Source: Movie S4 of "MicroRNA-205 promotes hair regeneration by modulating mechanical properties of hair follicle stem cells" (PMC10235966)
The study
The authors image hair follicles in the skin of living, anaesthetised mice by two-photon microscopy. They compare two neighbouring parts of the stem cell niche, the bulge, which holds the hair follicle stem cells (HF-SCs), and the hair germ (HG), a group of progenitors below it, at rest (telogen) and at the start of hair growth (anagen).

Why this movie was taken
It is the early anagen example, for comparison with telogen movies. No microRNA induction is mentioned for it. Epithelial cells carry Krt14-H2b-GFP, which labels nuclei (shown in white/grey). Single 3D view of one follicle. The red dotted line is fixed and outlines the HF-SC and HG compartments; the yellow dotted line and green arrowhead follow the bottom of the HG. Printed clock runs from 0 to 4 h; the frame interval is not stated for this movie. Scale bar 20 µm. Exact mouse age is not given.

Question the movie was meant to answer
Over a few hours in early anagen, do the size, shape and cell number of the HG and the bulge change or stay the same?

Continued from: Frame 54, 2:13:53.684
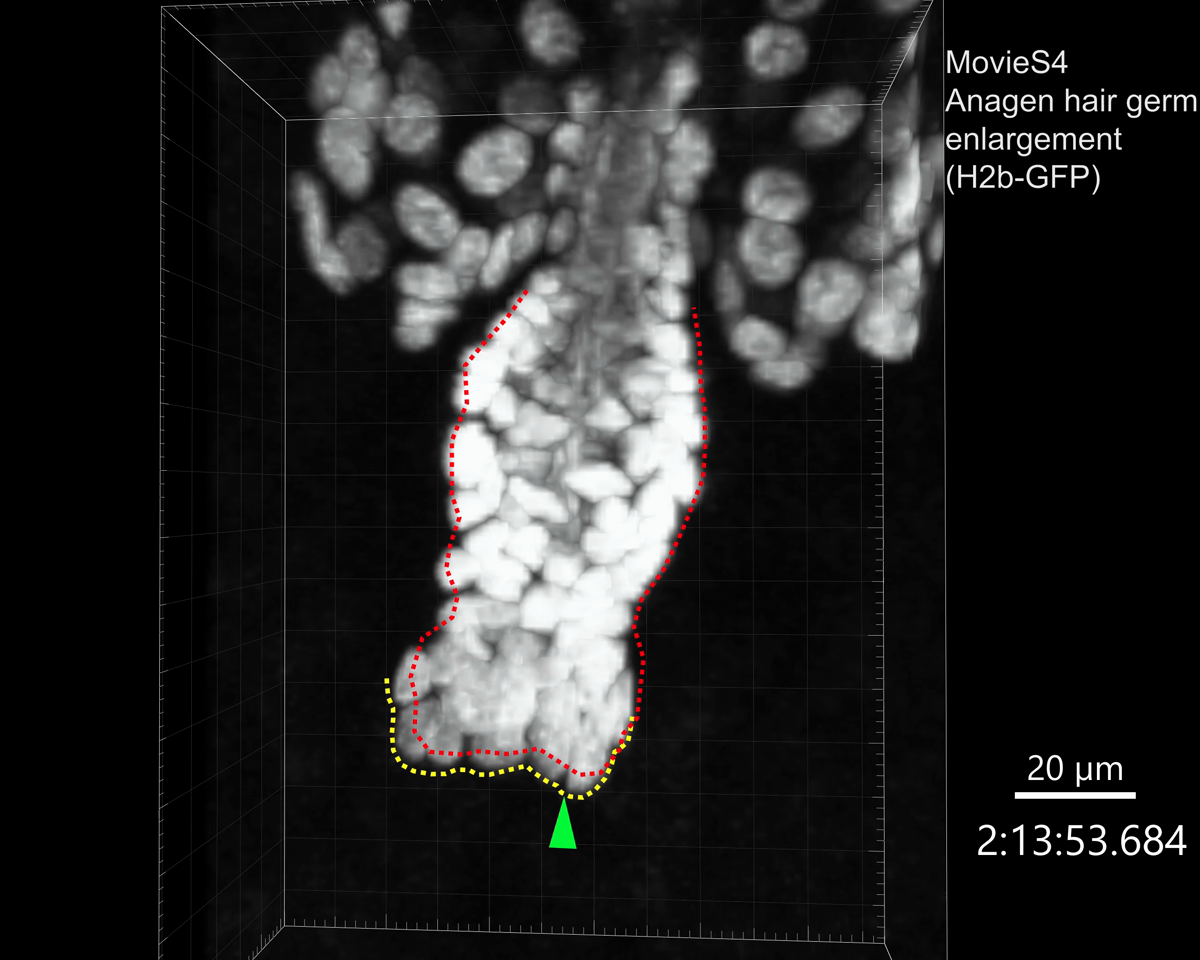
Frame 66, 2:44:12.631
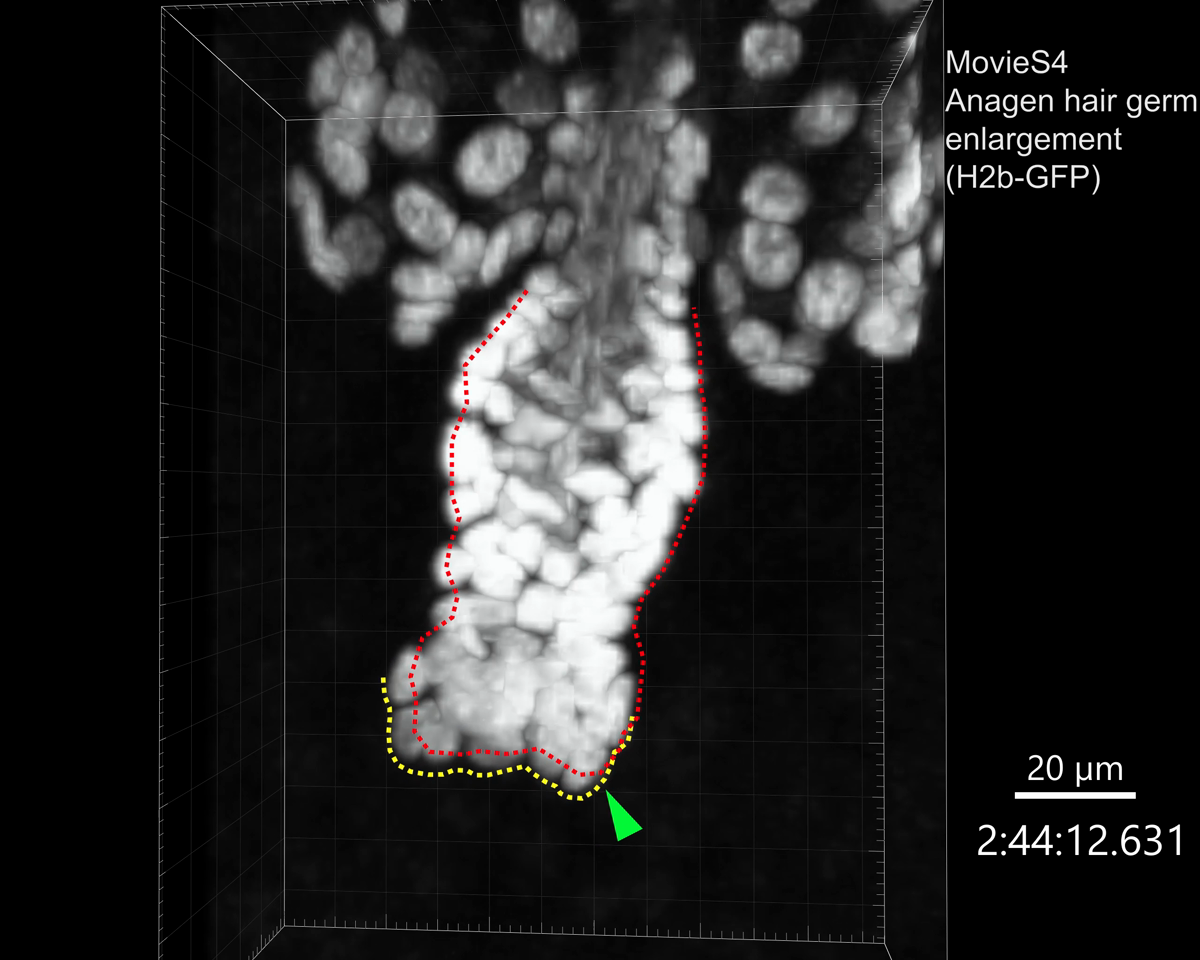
Germ nuclei are still settling slowly toward the base even though the germ's outer limit holds still. The traced base does not move over these 30 minutes. Bulge nuclei rise back by about 0.5 µm from their brief sinking while germ nuclei barely rise, so the germ gains about 0.3 µm on the bulge and its lower nuclei now lie more than 2 µm further from it than at the start. The notch on the opposite flank has opened clearly: the elongated surface nucleus there has slipped further from its neighbour nearer the bulge, leaving a dark gap. Nuclei moving within a fixed outline point to repacking as well as enlargement.

The dim basal nuclei still lie beyond the original outline, which supports lasting occupation of that space. The flank creeps out by another 0.5 µm, but bulge and epithelial nuclei on that side move as far, so shared tissue movement can account for it.

A dark cleft between the advancing flank's outer nucleus and its basal neighbour is more distinct. The two may have separated slightly, but chromatin also looks sharper elsewhere, and neither nucleus shows a mitotic figure. Hidden divisions remain possible. Bulge stem cells keep their neighbours, and none visibly enters the germ.

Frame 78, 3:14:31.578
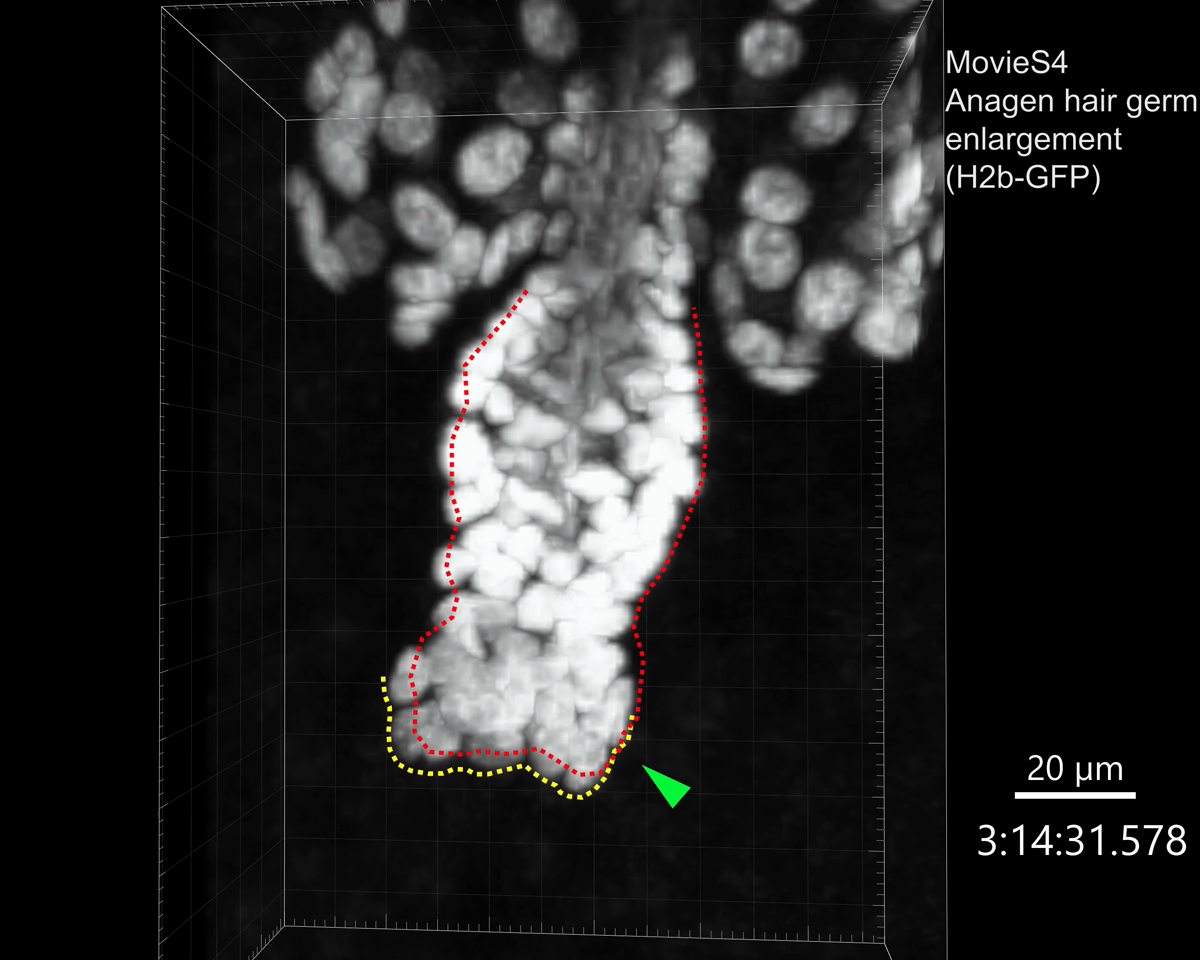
The germ keeps the shape it gained earlier and shows no resolvable growth over these 30 minutes. Its traced base and flank stay in place, the dim basal nuclei still fill the space beyond the original outline, and germ nuclei gain no more than 0.1–0.2 µm on the bulge, so their slow descent has now dropped below what can be resolved. The gain has lasted, which argues against a passing tissue wobble, but this movie does not show steady elongation. Early anagen growth may come in spurts, or may now be too slow to separate from tissue movement; these frames cannot decide.

The cleft beside the advancing flank's outer nucleus persists without steadily widening, so the separation I suggested earlier is not progressing. The notch on the opposite flank stays open and widens only slightly. Some central germ nuclei look more distinct, probably through sharper imaging or a slight change in depth, and I see no mitotic figure or added cell.

Bulge stem cells keep their neighbours, and the bulge wall on the advancing side stays about 2.5 µm outside its starting position. The lasting downward change is therefore confined to the germ, but the lasting sideways change is shared.

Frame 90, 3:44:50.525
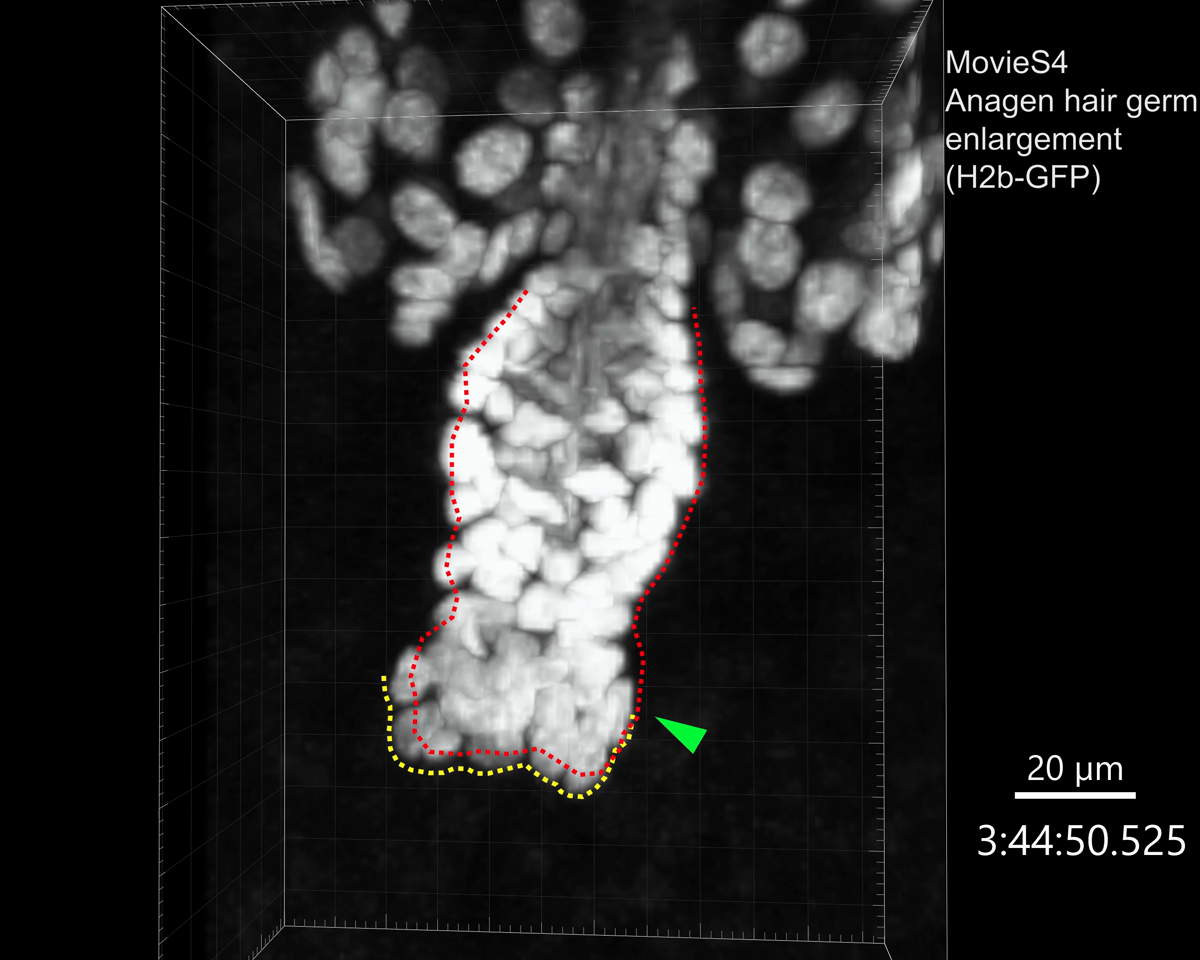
The germ again holds its enlarged form. Its traced base and flank do not move, its nuclei shift by 0.1–0.2 µm or less, and the dim basal nuclei stay beyond the original outline. The cleft beside the outer flank nucleus persists but looks shallower as germ chromatin blurs, probably an imaging change rather than renewed packing. The notch on the opposite flank stays open. The arrowhead's slide along the germ has no matching nuclear movement.

Near the end of the recording, the traced germ base has gained about 3.5 µm, roughly a tenth of the germ's length, mostly in the first 75 minutes. Nuclei give a more cautious figure: those in the lower germ have moved about 2.5 µm away from the bulge, some 60% of it in the first 75 minutes and the rest slowly over the next hour and a half. The flank's displacement overstates widening of the germ, because bulge nuclei on that side have moved outward by about 2.5 µm while the opposite bulge wall stayed put; bulge and germ have widened about equally. Bulge stem cells have otherwise kept their order. With no visible mitosis, cell enlargement or repacking probably explains much of the germ's gain, but overlapping nuclei prevent a reliable count and hidden divisions remain possible.

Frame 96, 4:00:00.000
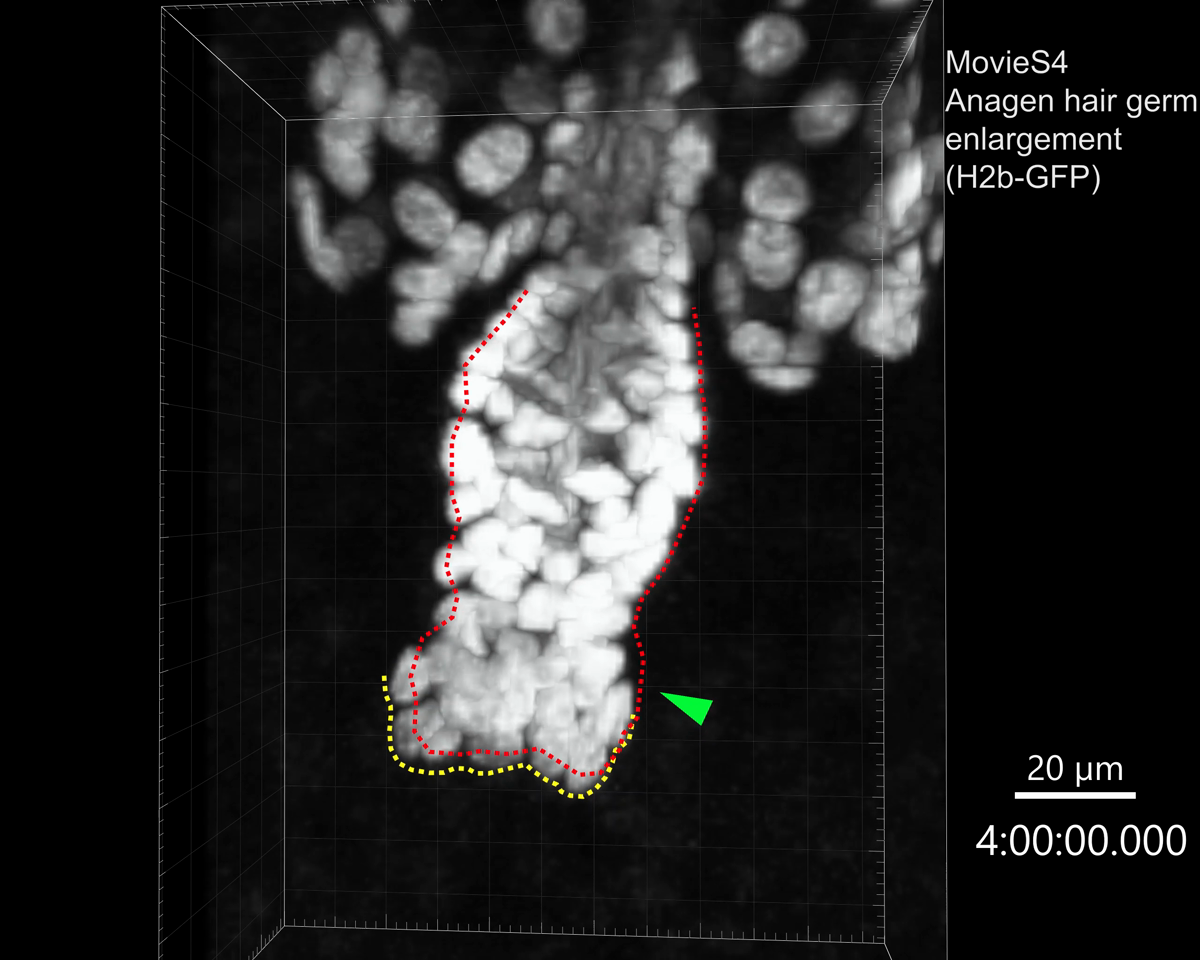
The germ ends the recording holding its gain, with no resolvable growth in these last 15 minutes. Its traced base and flank stay put, and its dim basal nuclei still lie beyond the original outline. The cleft beside the outer flank nucleus is fainter, but germ chromatin blurs with it, so I do not read this as cells closing up. Bulge stem cells keep their neighbours and positions, and I see no mitotic figure in either compartment.

Over four hours, then, the germ has lengthened modestly, its nuclei ending about 2.5 µm further from the bulge, while the bulge has kept its length. Both have widened toward the same side by a similar 2–2.5 µm, so only the downward change sets the germ apart. Cell number remains unresolved in the crowded germ. The contrast in lengthening fits germ progenitors responding to growth signals before bulge cells do; the bulge may also resist stretching along its axis more, perhaps through stiffer or more contractile cells, but nuclear labelling cannot show force. In a resting follicle filmed for the same study the germ drew back toward the bulge instead, so lengthening is not what every germ does over four hours, but one follicle of each kind cannot show that it is specific to anagen.

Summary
The bulge holds a stem cell reserve above the germ, whose progenitors, from other work, respond first to dermal papilla signals and drive downward growth [PMC7027765]. Here Krt14-H2b-GFP shows their nuclei, but not cell borders, papilla or force.

From 0 to 1:13 the traced germ base advanced by about 3 µm, roughly a tenth of the germ's length, and dim basal nuclei came to occupy space beyond the original outline. The nuclei moved less: measured against the bulge, those in the lower germ descended about 1.5 µm by 1:13 and 2.3 µm by 2:44, then held near 2.5 µm to 4:00. The whole follicle sank by about half a micrometre near 0:50 and again near 2:14, each time largely recovering within minutes. From about 1:43 a notch opened on one germ flank just below the bulge, as surface nuclei there slipped toward the base.

The other flank advanced about 4 µm in the trace and 3 µm or more in its nuclei, but the bulge wall on that side moved out by about 2.5 µm and the epithelium by about as much, so most of this is shared movement.

Bulge stem cells kept their neighbours and their place in the outer wall; none visibly entered the germ. I saw no clear mitosis. Cell enlargement or repacking probably explains much of the germ's gain, though hidden divisions remain possible.

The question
The movie answers this partly. The germ changed in size and shape: it extended modestly downward, as comparison of 0:00 with 1:13 and 2:44 shows, and it kept that form at 3:14 and 4:00. Its true lengthening is nearer 2.5 µm than the traced 3.5 µm. The bulge kept its length but not its width: one wall moved outward while the other stayed, widening it by about 2.4 µm, as much as the germ widened. A slow rotation or a stretch of the surrounding skin could do this, so germ-specific widening is not shown. Cell number is unresolved in the germ because nuclei overlap; in the bulge I saw no gain or loss, but not every nucleus could be counted. In a resting follicle from the same study the germ nuclei moved about 1.2 µm toward the bulge over four hours, the opposite direction. One follicle of each kind cannot establish a difference from telogen.

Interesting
1. The traced base stopped advancing mostly by 1:13, while germ nuclei kept descending slowly until about 2:44. Growth may be episodic, with cells repacking toward a base already extended, or the trace may have run ahead because dim basal signal brightened most during the first hour. Confidence is moderate for the timing and low for its cause. Tracking several follicles with a fixed dermal landmark and a membrane label would separate these.

2. Basal flank germ nuclei stayed dimmer than those on the opposite side, though the gap narrowed early on, when nuclei across the field also brightened. They probably lie deeper or under more scattering tissue, or express less Krt14; dilution by division is possible but should be partly refilled by continuing expression. Confidence is high for the difference and low for its cause. Depth-corrected imaging with a second nuclear label, and EdU afterwards, could test this.

3. Epithelial nuclei on the germ's advancing side shifted by up to 3–4 µm, against about 1 µm on the other side, and the bulge showed the same unevenness. Surrounding skin may stretch or rotate as the germ moves, or deform independently. Confidence is high for the uneven shift and low for any link to growth. Mapping displacement around growing and resting follicles, with collagen second-harmonic imaging, would test it.

